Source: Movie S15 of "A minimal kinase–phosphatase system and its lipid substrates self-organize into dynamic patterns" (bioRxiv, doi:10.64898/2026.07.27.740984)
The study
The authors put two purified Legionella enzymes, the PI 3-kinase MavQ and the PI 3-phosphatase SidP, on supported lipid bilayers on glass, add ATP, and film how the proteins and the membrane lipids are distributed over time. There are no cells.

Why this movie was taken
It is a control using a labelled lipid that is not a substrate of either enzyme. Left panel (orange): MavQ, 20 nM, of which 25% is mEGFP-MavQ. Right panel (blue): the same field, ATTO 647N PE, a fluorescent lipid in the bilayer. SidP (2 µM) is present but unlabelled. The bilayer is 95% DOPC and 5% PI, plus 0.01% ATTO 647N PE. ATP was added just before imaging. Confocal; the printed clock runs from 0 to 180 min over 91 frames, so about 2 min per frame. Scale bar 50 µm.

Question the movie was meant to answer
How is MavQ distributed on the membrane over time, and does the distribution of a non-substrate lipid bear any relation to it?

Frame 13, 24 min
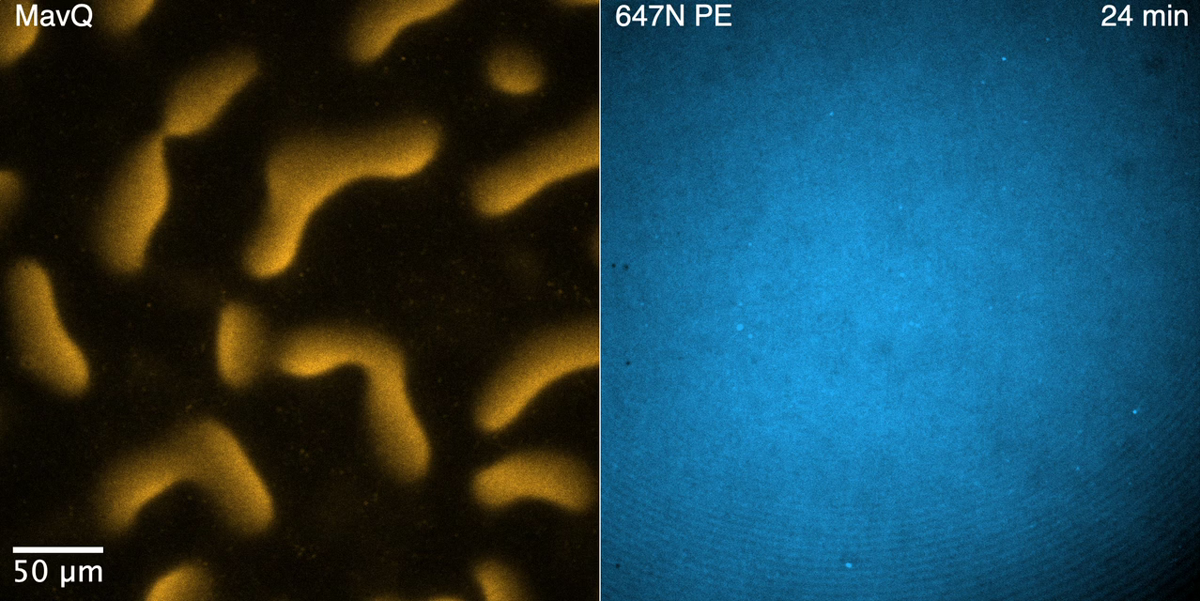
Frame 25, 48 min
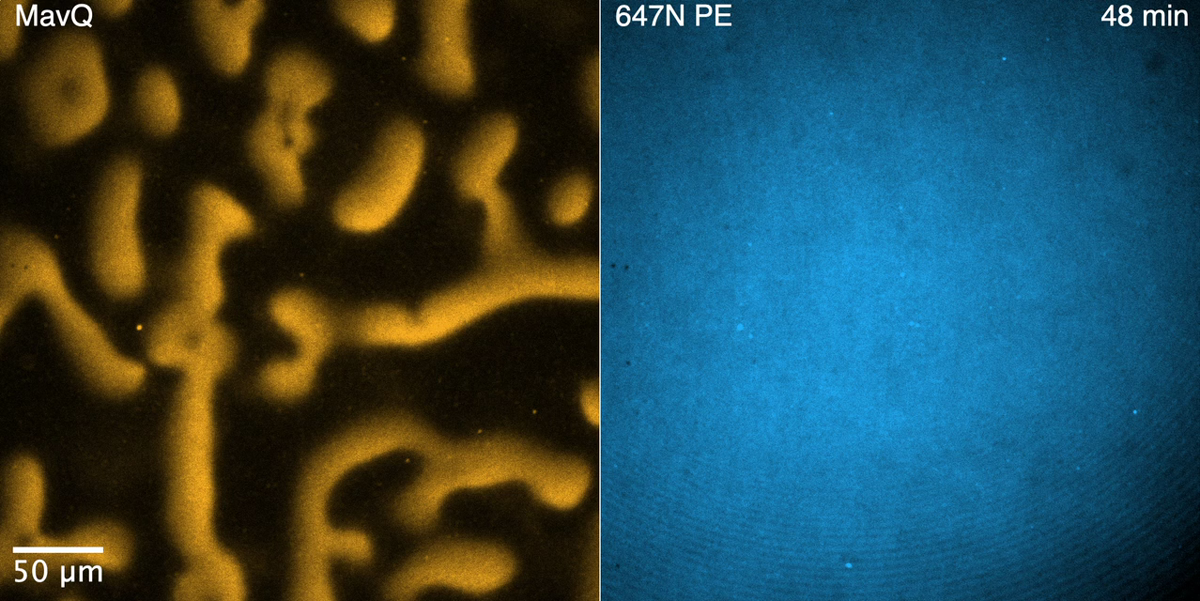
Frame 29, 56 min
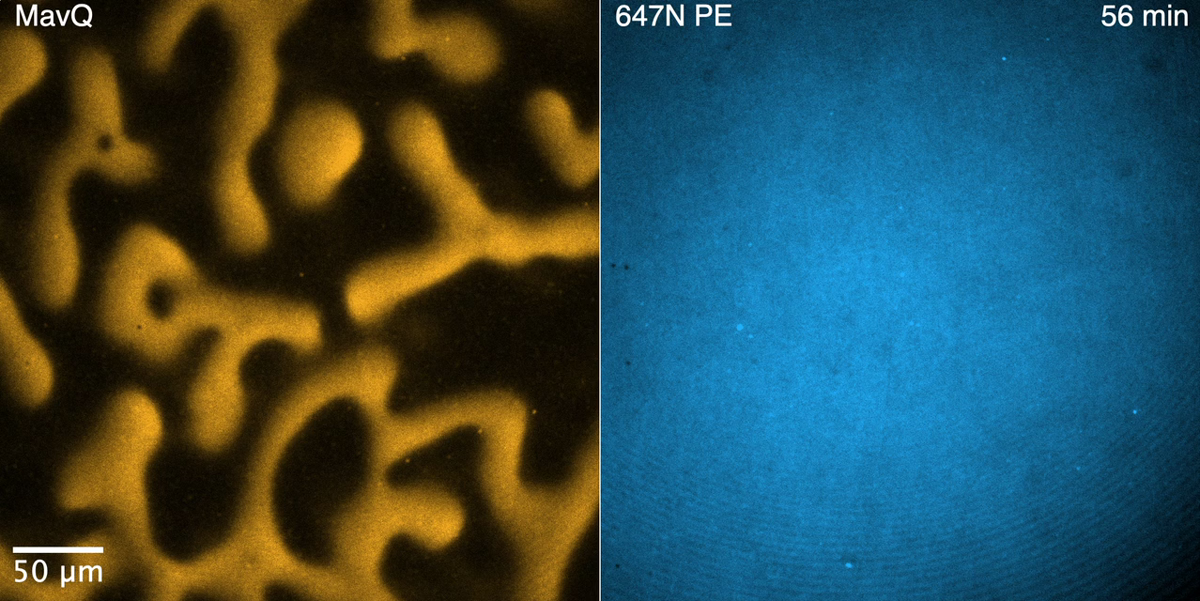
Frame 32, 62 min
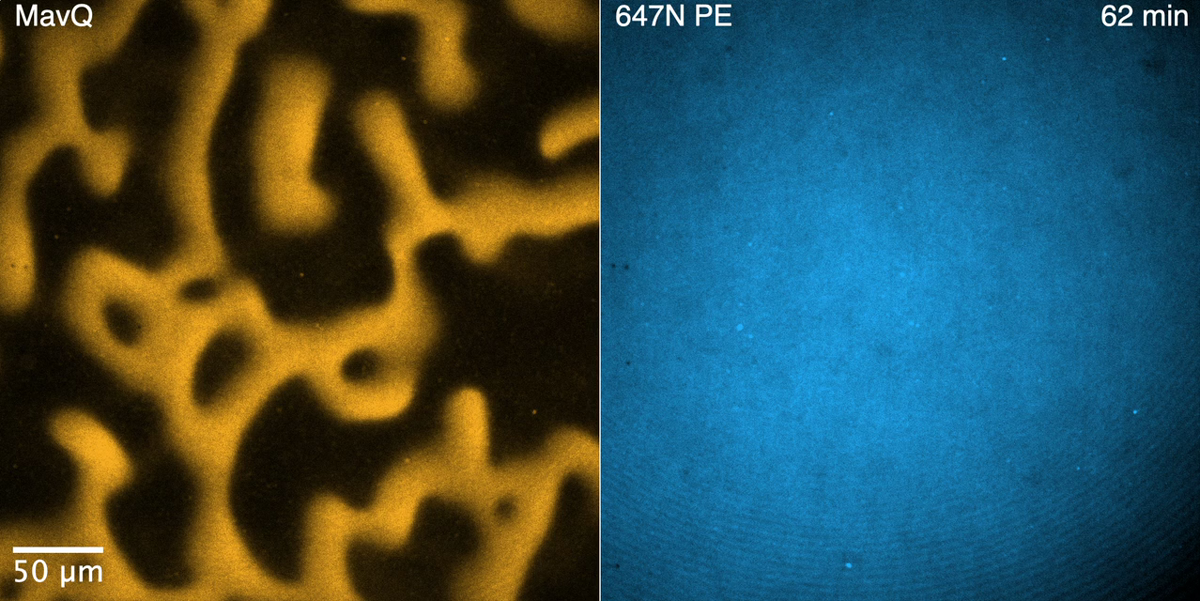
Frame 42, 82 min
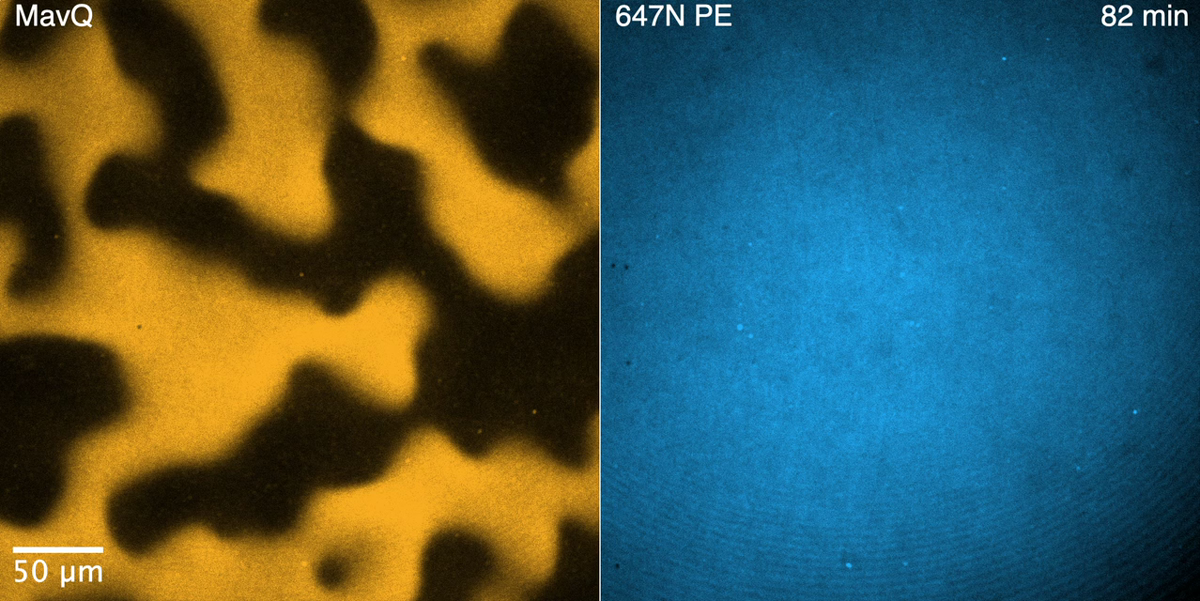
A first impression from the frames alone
A non-substrate lipid carries a weak, reversible negative of the MavQ pattern. Measured in the notes: PE is about 2% dimmer under early rings, 3-4% dimmer under dense bands, and recovers within one 2-min interval where MavQ leaves. Single frames look featureless by eye. Known: neither enzyme acts on PE. Lipid diffusion in fluid supported bilayers is generally fast enough to re-equilibrate over a band width in about this time. Inference: dense bound protein displaces bystander lipid through steric exclusion or transport along the protein gradient, so a lipid signalling pattern also becomes a mild physical pattern. An optical effect of the protein layer is not excluded.

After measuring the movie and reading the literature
Bystander lipid dims slightly under the protein pattern
A fluorescent lipid that neither enzyme acts on becomes about 2-4% dimmer where the enzyme MavQ crowds the membrane and brightens again once MavQ leaves, a real effect that the source paper already reports and plots from this very movie.

Cause first: no data here test fluorescence lifetime, unlabelled MavQ or fast dynamics, so the mechanism is untested. What is seen is a change in brightness.

MavQ makes the signalling lipid PI3P and SidP removes it; together they draw moving protein patterns on a flat membrane. The question is whether a lipid neither enzyme touches feels that pattern. By eye the labelled PE looks even. Once each pixel is corrected for its own average, PE is darker where MavQ is denser in 86 of 86 frames, and mirroring MavQ abolishes the link. The contrast is 1.9% under early rings and 3.75% under dense bands at frame 19. PE rises when MavQ leaves in 40 of 40 frame-steps and falls on arrival in 34 of 34, within one 2-minute frame. Nothing is found before patterns form, and a planted dip is recovered. The observation is confirmed, in display grey values.

Labelled PC and PI at 5% PI, and PC and PE at 1% PI, also dim: 4 of 5 other movies. The fifth, labelled PI at 1% PI, brightens, since there it is the scarce substrate. Two dyes of different colour and label position dim by similar amounts, 2.6-3.1% on departure. That makes a dye-specific effect less likely. A small optical loss remains possible. I favour weak displacement of lipid by the crowded protein layer (inference, about 75%), without being able to choose firmly between steric exclusion and diffusiophoretic push.

Some measurements cut the other way. With a rolling baseline the dip vanishes late, the dose curve bends at high MavQ, and MavQ is clipped late. A small lag below the frame interval appears in 4 of 4 dipping movies tested, so the match is not strictly simultaneous.

The finding is not new. The paper states that PE and PC are weakly excluded from MavQ-dense regions, cites this movie, and offers the same two mechanisms as the reader. Fig. 3E is a PE heat map at what matches frame 19. The nearest other paper opened shows MinDE waves pushing unrelated membrane proteins and lipid-anchored cargo into anticorrelated patterns (PMC6158289).

What is left is small: numbers, and the persistence of the dip in slow late patterns with a fixed baseline, -3.7% in this movie and -4.5% in S14. The paper's ten-frame background subtraction would largely hide that. Raw data are needed. A low score is right: real, repeated, and already reported and explained by the authors.

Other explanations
1. Diffusiophoretic push along the protein gradient (one form of the 75%; about 30% as main cause). For: known for membrane cargo in MinDE. Against: no clear rim outside edges (rises of about 0.3-0.7% near edges in some profiles could come from filtering) and a persisting dip inside broad, slow zones. Not excluded.
2. Quenching, or excitation or collection loss, without lipid loss: about 22%. For: proportional, nearly simultaneous dimming is its prediction, and MavQ is GFP-labelled in every movie. Against: two dyes of different colour and label position dim alike; S16 brightens. But a 2-3% optical loss could hide beneath S16's gain of about 8%.
3. Bleed-through of GFP: under 1%; it would brighten the lipid channel.
4. Image artefact (bleaching, drift, compression, contrast): about 2%. Mirrored, shifted and pre-pattern nulls are flat; a planted dip is recovered.

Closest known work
Nearest is the source preprint itself, PMC13483921 (passages read by DOI): same movie, finding and mechanisms. Left over: only numbers, and persistence in slow patterns.
PMC6158289 (opened, passages read): MinDE waves produce anticorrelated patterns of unrelated membrane proteins, lipid-anchored streptavidin and cholesteryl DNA. Same: bystander forms a negative of a protein pattern. Differs: large cargo and net transport rather than a 2-4% dip in a plain phospholipid.
Shih et al. 2019 Biophys J and Ramm et al. 2021 Nature Physics: cited by the preprint, not found in the searches, not opened; they may come closer.
PMC7986748: seen in search, not opened; MinDE deforming membranes.

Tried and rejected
Mirrored and time-rolled MavQ: no correlation, except r = -0.19 for a 7-frame roll in frames 60-91, where the pattern barely moves. Pre-pattern frames: none. 'No lag': withdrawn; a small lag of the same sign appears in 4 of 4 dipping movies tested (31/43, 43/43, 39/43, 43/43 frames), below the frame interval. Lipid rim at edges: not clear. Non-monotonic dose at high MavQ: probably rolling baseline and clipped MavQ, not proven. Loss of the dip after frame 50: baseline effect, tested with a fixed baseline. Apparent PE recovery deep inside wide zones in frames 30-40 (-2.1% to -0.2%): not trusted, as high-pass filtering can produce it. Comparing slopes across movies: rejected, since MavQ display scaling differs; departure steps used instead.

